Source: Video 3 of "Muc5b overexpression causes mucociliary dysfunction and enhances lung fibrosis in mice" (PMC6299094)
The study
The authors use mice that make extra Muc5b from added transgenes, mice that lack Muc5b, and matched littermates. They examine how the amount of this gel-forming mucin relates to mucus transport and to lung scarring after bleomycin.

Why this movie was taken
It is the control example for the Scgb1a1-Muc5b line, from a transgene-negative (wild-type) littermate aged 8–12 weeks; a companion movie shows a transgenic mouse. The trachea was removed, opened to expose the luminal epithelial surface, allowed to equilibrate for 30 min at 37 °C and filmed by micro-optical coherence tomography. There is no dye or fluorescent marker: grey level is light reflected by the tissue and surface liquid. Single panel, cross-sectional view, beam scanned along the longitudinal direction. Acquisition is stated as 100 frames per second; the movie's playback timing is not stated, and no clock or scale bar is visible in the frames supplied.

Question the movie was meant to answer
What do the surface layers, ciliary beating and movement of mucus particles look like in a trachea without the Muc5b transgene?

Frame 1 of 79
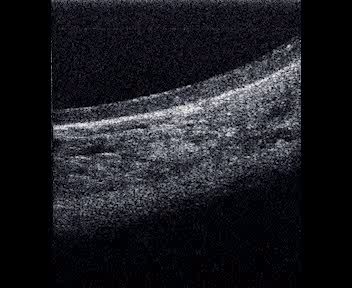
The wall of a wild-type mouse trachea lies opened here with its lumen facing up, so this preparation shows mucociliary clearance with normal Muc5b expression. In mouse airways generally, secretory cells (club cells among them) release Muc5b, which hydrates into a gel. Multiciliated cells beat in a thin periciliary liquid and propel that mucus toward the larynx. Transport depends on ciliary force, hydration and mucin concentration, and the study asks how altering Muc5b dose shifts that balance; this littermate sets the baseline.

The surface is continuous and smoothly curved, with no large mucus plaque or plug standing above it. The thin, weakly scattering layer lining the lumen is very probably the epithelium, resting on a strongly reflecting band of basement membrane and collagen-rich lamina propria. In companion recordings from the same study, a similar layer sits on the same kind of band while surface liquid is visible as a separate layer above it, and micro-OCT of pig trachea also places epithelium on lamina propria beneath the surface liquid (PMC3553101). Here no separate liquid or mucus layer can be resolved above the cells, so it is probably thin or scatters too little light to be seen. Short brighter segments along the luminal edge could be ciliary tufts or reflections from the liquid surface. Deeper, layered connective tissue includes darker pockets, perhaps cartilage or vessels, before the signal fades with depth.

Beating and transport cannot be judged from a still; flickering at the luminal edge or particles travelling along it would reveal them.

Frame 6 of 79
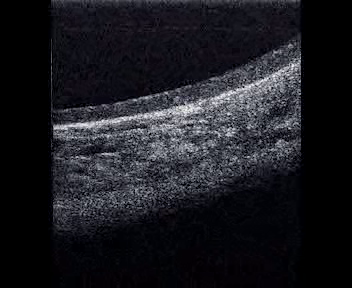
The ciliated surface is probably beating over an otherwise motionless wall. The short reflections along the luminal edge break up and re-form from frame to frame, most clearly on the steeper part of the surface, while the band and the connective tissue landmarks below hold their positions. Whole-trachea drift therefore cannot explain the change. Cilia sweeping through the beam would alter reflection this way, though ripples in the surface liquid or video compression, which visibly corrupts a patch of the edge once, could contribute.

Because the changes lie at the outer edge rather than along the deeper band, they modestly favour reading the pale layer as epithelium. Its thickness stays the same. No particle can be followed along the surface, so transport and its direction remain unshown. If each movie frame is one acquisition, this interval is about 50 ms, less than one beat at the 10–15 Hz often reported for warm mouse trachea, so beat frequency cannot be read yet.

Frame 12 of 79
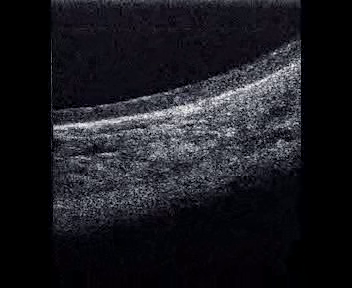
The surface continues the same restless activity without a new event, consistent with cilia still beating over a wall that stays in place. The luminal edge keeps changing its reflections, now also over the flatter stretch, where a short bright segment appears at frame 9 and is gone by the next frame. Since it does not reappear farther along, it gives no evidence of a carried mucus particle; a ciliary tuft briefly reflecting more strongly is a plausible source, but speckle or compression noise could look the same.

The pale layer keeps its thickness and the deeper landmarks keep their positions, so no mucus is visibly building up and the tissue is not contracting or drifting. If movie frames match acquisitions, about 110 ms have passed since the start, only one or two beats at the commonly reported rates. No regular rhythm can be read from this flicker, so beat frequency and transport remain unmeasured.

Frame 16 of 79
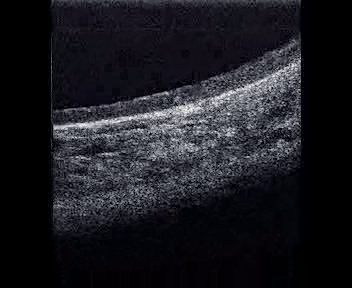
The luminal surface keeps flickering over a still wall, and on the flatter stretch one reflective spot lights up repeatedly at the same place. It is weak at frame 12, absent at frame 13 when a neighbouring stretch is brighter, then stands out in place through frames 14-16 and is strongest at frame 15. A ciliary tuft rooted in its cell could do this, as its shafts sweep but its base stays fixed. A mucus fleck is not excluded, because at the roughly 40 micrometres per second reported for unstimulated, excised mouse trachea (PMC2654158), it would move only a micrometre or two in the roughly 40 ms these frames span if they match acquisitions. Lack of visible displacement therefore says nothing about whether clearance is working.

On the steeper part, edge reflections strengthen at frames 13-14 and then weaken. One such rise and fall could reflect part of a beat, but also speckle or compression, and it does not establish a rhythm. The pale layer keeps its thickness, with no sign of mucus accumulating.

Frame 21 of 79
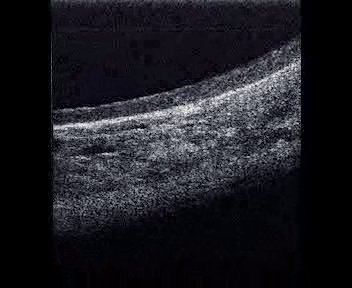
The ciliated surface keeps flickering over a still wall, probably because cilia tilt in and out of the angle that reflects light best. On the lower part of the steep slope, a small reflection strengthens at the luminal edge at frame 18, holds its place through frame 20 as it broadens into a short arc, and is weaker by frame 21. A tuft anchored to its cell would brighten and fade on the spot like this. If movie frames match acquisitions, it lasted about 20-30 ms, part of one beat at commonly reported rates, but a single appearance shows no rhythm, and speckle or compression could mimic it.

The spot noted earlier on the flatter stretch is strong again at frame 21, now joined to its neighbours because the whole far stretch of the edge brightens at once. Its return at the same place supports a fixed reflecting site, such as a tuft or the top of one cell. Neither reflection travels along the epithelium, so mucus transport remains unshown. The pale layer keeps its thickness.

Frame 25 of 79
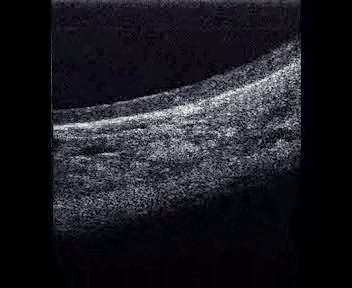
The cilia along the flatter stretch are probably still beating, with neighbouring patches reflecting at different moments. At frame 21 the far, flattest end carries a nearly continuous bright luminal edge. By frame 22 only its extreme end stays bright, and by frame 23 that has dimmed too. A segment low on the slope then flashes at frame 24, and one in the middle of the flatter stretch strengthens at frame 25. Ciliated cells beating out of phase could produce this patchwork, as could small changes in the tilt of the liquid surface. The bright segments do not advance in a steady order, so they show neither a metachronal wave nor a mucus particle being carried. A brief hazy patch within the pale layer is blocky and looks like compression, so it should not be read as secretion.

The reflective band and the dark pocket beneath it hold their positions, so wall motion does not explain the fading edge. The pale layer also keeps its thickness: this normal-Muc5b surface shows no visible mucus build-up, but its clearance rate remains unmeasured.

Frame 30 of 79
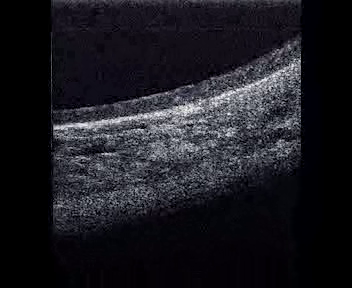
The luminal surface goes on flickering over a still wall, with no new event, consistent with ciliated cells still beating in place. On the flatter stretch a short bright segment stands out near the far end at frame 27, at the spot that lit up earlier. The edge there then dims, and the far end is at its weakest by frame 30, while the edge near the foot of the slope brightens. Neighbouring ciliated cells passing through a reflective posture at different moments could do this, but the changes are no larger than the earlier flicker and give no beat frequency.

If movie frames match acquisitions, about 0.3 s has now passed, enough for roughly three or four beats at commonly reported rates. Mucus moving at tens of micrometres per second would have gone only several to perhaps 20-30 micrometres, and no fleck stays distinct long enough to follow. The missing displacement therefore reflects a lack of trackable particles, not evidence of stalled clearance. The pale layer's unchanged thickness again shows no mucus build-up.

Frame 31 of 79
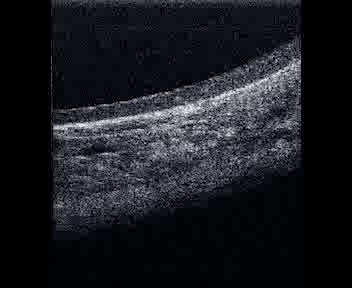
The tracheal surface shows no clear physiological change in this single step, and the cilia cannot be judged from it. The luminal edge turns from a smooth, faint line into a row of short bright segments. But the texture of the deep connective tissue and the empty lumen is redrawn at the same moment, which points to a video compression refresh. Cilia may still be beating, but their movement would not alter tissue far below them. The dark pocket's rounder, blocky outline should likewise not be read as a vessel or gland opening.

The reflective band, the pocket and the line beneath it stay in place, and the pale layer keeps its thickness, so the wall has not contracted and mucus has not visibly built up. A grainy bright patch within the pale layer, where the slope begins, also survives the redraw at its place. Because this image does not carry over old texture, the patch is real structure that has stayed put since the first frame. Flowing surface liquid would not hold it, which fits the layer being epithelium. No mucus particle can be followed.

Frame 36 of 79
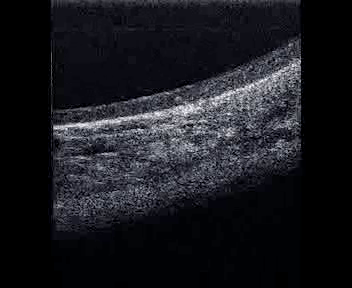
The ciliated surface resumes its local flicker over a still wall, with no new event. High on the steep slope, bright points appear at the luminal edge at frames 33-34, stay in place, and fade by frame 35. Lower on the slope, where a tuft-like reflection lit up at frames 18-20, the edge goes dim through frames 34-36. The reflective band beneath does not shift with them, so wall motion is not the cause. Cilia tilting briefly into and out of a reflective posture, rooted in their cells, could do this; so could speckle. If movie frames match acquisitions, the bright points lasted some 10-20 ms, part of one beat, and give no frequency.

The grainy bright patch inside the pale layer, where the slope begins, keeps its position, as it has since the first frame. Over about 0.35 s on the same assumption, mucus carried at roughly 40 micrometres per second, a speed reported for unstimulated excised mouse trachea (PMC2654158), would have moved over 10 micrometres. The patch therefore fits a structure anchored in the epithelium, such as part of a cell, better than carried mucus.

The pale layer's thickness is unchanged, with no visible mucus build-up. The deep pocket loses its round outline by frame 36, supporting the earlier view that this shape was compression.

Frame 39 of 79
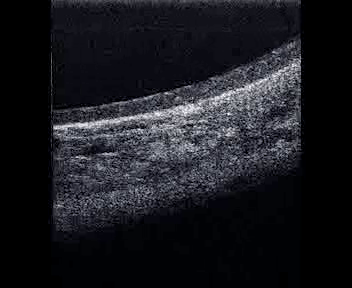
The ciliated surface shows only its usual flicker over a still wall, with no new event. Where the flatter stretch meets the slope, the luminal edge goes from separate bright segments to a thinner, more continuous line by frame 38. Cilia settling briefly into a similar posture, or a smoother liquid surface, could do this. The edge as a whole still changes from frame 38 to 39 about as much as at any other step, while the deeper tissue barely changes, so the thin line should not be read as cilia stopping. If movie frames match acquisitions, these 30 ms cover less than half a beat at commonly reported rates.

The grainy bright patch inside the pale layer stays in place above the reflective band, still fitting a structure anchored in the epithelium. The layer keeps its thickness, so no mucus build-up is visible, and no particle reveals transport.

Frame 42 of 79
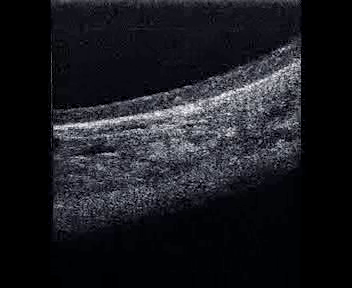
The ciliated surface keeps up its local flicker over a still wall. Along the flatter stretch, the spot that has lit up before flashes strongly at frame 40 and is back to an ordinary level by frame 41, and the edge is uneven by frame 42. High on the steep slope the luminal edge stays bright through all three frames: short segments stand out at one place at frames 40-41, then beside it at frame 42, while the reflective band below keeps its position. Cilia tilting into a reflective posture could produce this, as could speckle.

The frame 40-41 segments sit where bright points appeared at frames 33-34, which suggests a fixed reflecting site. If movie frames match acquisitions, the gap is about 70 ms, compatible with one beat near 14 Hz, but two appearances do not establish a rhythm.

The grainy patch within the pale layer stays put, still favouring an anchored structure. No particle reveals transport, and no mucus build-up is visible.

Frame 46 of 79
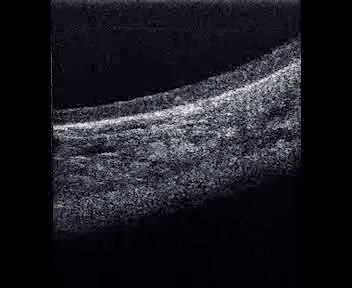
The ciliated surface keeps flickering over a still wall, probably because its cilia are still beating, but the flicker shows no clear rhythm. High on the steep slope, the short bright edge segment of frame 42 gives way to two separate bright points at frame 43, which weaken at frame 44 and have faded by frame 45. At the far, flat end, a brief reflection at frames 43-44 is gone by frame 45, while the edge nearer the slope dips sharply at frame 44. Tufts tilting in and out of a reflective posture could do all of this, as could speckle. If movie frames match acquisitions, these 40 ms cover only about half a beat at commonly reported rates.

The grain within the pale layer also changes more from frame to frame than the connective tissue below, on the flatter stretch as well as the slope, as it has throughout. Motion inside living epithelial cells could cause this; in pig bladder epithelium, intracellular motion makes OCT speckle vary in the same way (PMC8363479). The changing grain is therefore compatible with epithelium, and the grainy patch holding its place argues against a layer of flowing liquid. The layer's thickness is unchanged, and no mucus particle reveals transport.

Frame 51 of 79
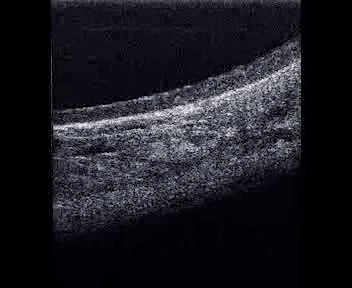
The ciliated surface keeps flickering over a still wall, with no new event. Along the flatter stretch, the luminal edge stays weak through frames 47-50, then brightens abruptly along much of its length at frame 51, with short segments on the slope too. Cilia in neighbouring cells returning to a reflective posture could do this, as could a change in the liquid surface. The connective tissue below barely changes at that step, so a whole-image redraw does not explain the brightening, but one recovery cannot be counted as a beat.

The grainy patch within the pale layer stays in place. It has now held its position since the first frame, roughly 0.5 s if movie frames match acquisitions, in which mucus carried at about 40 micrometres per second would have moved some 20 micrometres. This favours an anchored epithelial structure. The layer keeps its thickness, so no mucus build-up is visible, and no particle reveals transport.

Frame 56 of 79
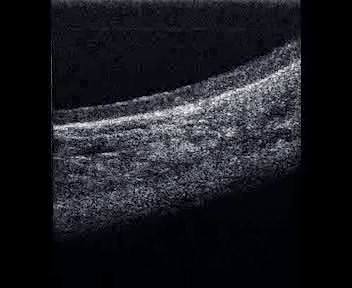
The ciliated surface keeps flickering over a still wall, with no new event. High on the steep slope, the luminal edge brightens at frame 52, stays bright through frame 54 and is dim by frame 56. Before the slope begins, a run of bright segments lights up at frame 55 and weakens by frame 56. Cilia entering and leaving a reflective posture at different moments could do this, but speckle remains possible.

The bright points high on the slope at frames 33-34, 40-41, 43 and 52-54 sit at the same place, so the reflecting site is probably a fixed tuft or cell top. Their spacing ranges from a few frames to about ten and gives no steady beat frequency.

The grainy patch within the pale layer is still in place, about 0.55 s after the first frame if movie frames match acquisitions, which continues to favour an anchored epithelial structure. The layer's thickness is unchanged, and no particle reveals transport.

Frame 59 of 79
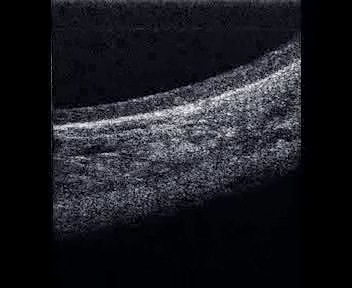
The ciliated surface keeps flickering over a still wall, with no new event. Near the far, flat end, a short bright segment appears on the luminal edge at frame 57, the brightening extends toward the extreme end at frame 58, and it has faded by frame 59, while the connective tissue grain beneath hardly changes. Neighbouring tufts passing through a reflective posture could do this within part of one beat. Speckle remains possible, and compression smears the pale layer there by frame 59.

High on the steep slope, a small point at the site that brightened before is visible in all of frames 57-59, modest in strength. It adds no new interval, so the flicker still gives no beat frequency.

The grainy patch within the pale layer stays put, still favouring an anchored structure. The layer's thickness is unchanged, so no mucus build-up is visible, and no particle reveals transport.

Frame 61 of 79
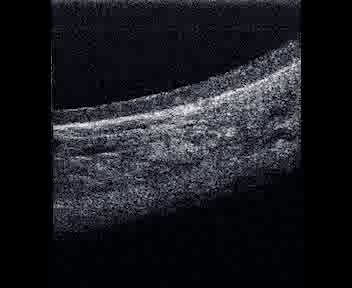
The tracheal surface shows no clear physiological change here, and ciliary activity cannot be judged from the last step. The edge flickers as usual between frames 59 and 60. At frame 61 the luminal edge on the flatter stretch sharpens into a thin bright line, but the deep connective tissue and empty lumen are redrawn too. This repeats the refresh at frame 31, so it is probably compression, not cilia moving into a reflective posture together.

The grainy patch within the pale layer survives this second redraw at the same place. Frames 1, 31 and 61 are each drawn afresh and all contain it, so carried-over texture does not explain its persistence. It is an anchored structure, probably within the epithelium.

The reflective band, the dark slit beneath it and the pale layer's thickness also survive the redraw, which supports a stationary wall without visible mucus build-up. No particle reveals transport.

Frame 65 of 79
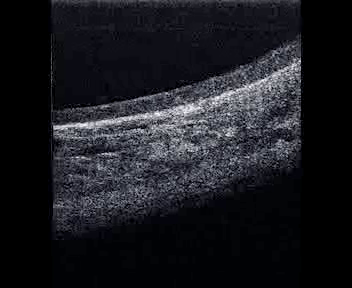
The ciliated surface returns to local flicker over a still wall after the refresh, with no new event. Along the flatter stretch, the sharp luminal edge of frame 61 softens by frame 62, a segment nearer the slope stands out again at frame 63, and a short segment in the middle of the stretch brightens at frames 64-65 while the far end fades. Cilia passing briefly through a reflective posture could do this within part of one beat. Speckle could too, and compression may add to the softening just after the refresh.

If movie frames match acquisitions, about 0.64 s has passed, time for some six to ten beats at commonly reported rates, yet the flicker still has no readable rhythm. The pale layer keeps its thickness and the reflective band its position, so this normal-Muc5b surface shows no visible mucus build-up. No particle can be followed, leaving transport unmeasured.

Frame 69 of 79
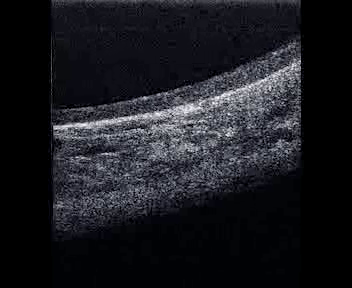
The ciliated surface keeps flickering over a still wall, and the pale layer again shows fine motion within itself. Its grain rearranges through frames 66-69, on the flatter stretch as well as the slope, while the reflective band and a bright cluster in the connective tissue below hold their places and much of their pattern. This is the same contrast as around frame 46 and in the other frames, so it is a steady property of the layer and not a new event. Scatterers too small to resolve could scramble the grain this way, most simply organelles inside epithelial cells, since the grainy patch and part of the coarser pattern stay fixed.

At the foot of the slope, a thin arc outlines the luminal edge from frame 67 through frame 69 with little change in strength. High on the slope, the recurring bright site stands out at frames 66 and 69. Anchored tufts or cell tops could look like this. Neither feature travels along the surface, so they reveal no transport, and the layer's steady thickness shows no mucus build-up.

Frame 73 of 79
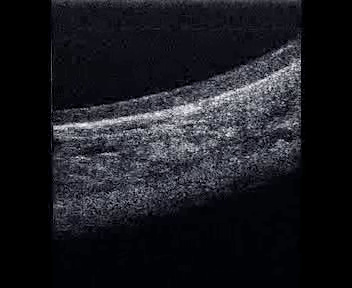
The ciliated surface keeps flickering over a still wall, probably because neighbouring tufts pass through a reflective posture at different moments. On the flatter stretch, the luminal edge brightens at the far end in frames 70-71. At frame 72 that end dims while a segment nearer the slope stands out, and by frame 73 both are weak. Nearby ciliated cells beating slightly out of phase could produce this order, but one step is too little to show a metachronal wave, and speckle could also do it. It is unlikely to be carried mucus: the shift is about as long as the pale layer is thick, probably tens of micrometres, and covering that in about 10 ms would far exceed reported clearance speeds.

High on the slope, a bright edge segment appears by frame 73, again without a regular interval. The reflective band and dark slit stay put and the pale layer keeps its thickness, so there is no visible mucus build-up, while transport remains unmeasured.

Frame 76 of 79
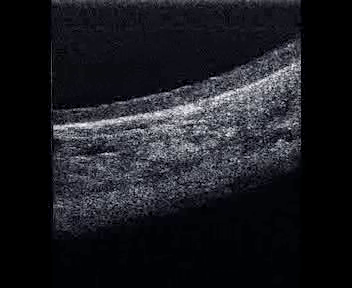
The ciliated surface keeps flickering over a still wall, probably as separate tufts pass through a reflective posture. On the flatter stretch, a short bright point stands out on the luminal edge at frame 75 and is gone by frame 76. By then the edge has become a row of short arcs, and low on the slope a distinct bright segment flashes in that single frame, the strongest reflection yet at the place that lit up at frames 18-20 and 24. The segment high on the slope at frame 73 has meanwhile broken into grain. Reflections returning at fixed places fit tufts or cell tops that stay anchored while their surface moves.

The deep connective tissue grain barely changes through these frames, so a whole-image refresh like those at frames 31 and 61 does not explain the edge changes; speckle still could, and compression may exaggerate the stillness below. If movie frames match acquisitions, these 30 ms cover less than half a beat at commonly reported rates. No reflection can be followed along the surface, so transport remains unmeasured, and the pale layer's steady thickness shows no mucus build-up.

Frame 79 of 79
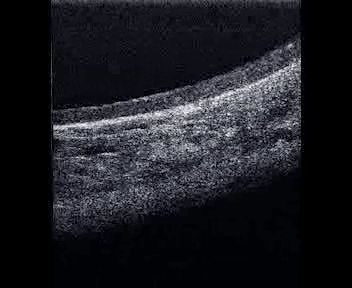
The ciliated surface keeps flickering over a still wall to the end, with no new event. Where the flatter stretch approaches the slope, bright points stand out on the luminal edge at frame 78 and soften in place by frame 79; the flash at the foot of the slope has already faded by frame 77. Tufts briefly in a reflective posture could do this, as could speckle. High on the slope a segment brightens at frames 78-79, but beside the one at frame 73 and not at the same place, so the two cannot be timed as beats of one tuft.

Over the whole movie, about 0.8 s if movie frames match acquisitions, this normal-Muc5b trachea keeps a surface layer of steady thickness without visible mucus build-up. The layer is very probably epithelium, because the grainy patch and part of its coarser pattern stay fixed throughout and no separate liquid is resolved above it. Its luminal edge changes far more than the wall below, even between the frames drawn afresh, so the surface really moves. Beating cilia are the likely cause, but no rhythm identifies them. No particle could be followed, so clearance is neither demonstrated nor shown to fail.

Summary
In an airway, secretory cells release Muc5b, which hydrates into mucus, and multiciliated cells sweep it toward the larynx. This wild-type trachea kept a thin, pale surface layer over a stationary reflective band for all 79 frames, about 0.8 s if each movie frame is one acquisition. The layer is very probably the epithelium: a grainy patch within it held its place from first frame to last, and companion recordings show a similar layer beneath separately visible liquid. Here no liquid or mucus layer was resolved above the cells. The layer's thickness varied by about 1% at most frames, and no mucus plaque built up on it. Short reflections along its luminal edge brightened and faded in place, as at frames 18-20, 33-34, 57-58 and 76, often returning to the same sites. The edge pattern was largely renewed within about 20 ms on the same timing, while the wall below stayed nearly constant. Beating cilia are the likely source; ripples in the surface liquid remain possible. At frames 31 and 61 the whole image was redrawn by compression, so edge changes at those steps say nothing about cilia. No mucus particle could be followed and the flicker had no readable rhythm.

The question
This movie answers the question partly. It shows the surface architecture best: a continuous epithelium over a reflective band, recognisable at frames 1, 25, 42, 61 and 79, with no mucus plaque or plug and no resolvable liquid layer above. Surface motion is shown: frames 1, 31 and 61, each drawn afresh, differ far more at the luminal edge than in the wall. That cilia cause it is likely but not demonstrated, because the flicker has no preferred frequency in the 10-15 Hz range expected for warm trachea. Mucus particle movement is not answered: no fleck was displaced along the surface, and under a second allows only some 30 micrometres at the roughly 40 micrometres per second reported for unstimulated excised mouse trachea (PMC2654158). Clearance is therefore neither shown nor excluded, and the movie alone says nothing about Muc5b's effect.

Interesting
1. Grain within the pale layer rearranged in every frame, on the flatter stretch and the slope alike, while connective tissue of similar brightness changed much less. The difference also holds between frames 1, 31 and 61, so carried-over compression does not explain it. Part of the pattern stayed fixed, which favours motion inside living cells over flowing liquid; similar speckle variation is reported in pig bladder epithelium (PMC8363479). Confidence is moderate. Uncompressed recordings before and after fixation or ATP depletion would test it.

2. Neighbouring stretches of the luminal edge brightened at different moments (frames 21-25, 70-73), and certain sites, such as one high on the slope at frames 33-34, 40-41, 43 and 52-54, lit up repeatedly. Anchored ciliated patches may beat out of phase, with local coordination only. Confidence is low, since the intervals were irregular. Longer raw recordings, analysed for frequency and phase along the edge and paired with high-speed en face imaging and acetylated tubulin staining, would test this.

3. A dark pocket with a bright line beneath it lies in the connective tissue under the flatter stretch and survives both redraws. That it is real structure is fairly certain; a vessel, gland or cartilage margin are guesses. Histology registered to the scan plane, with endothelial and cartilage stains, would identify it.

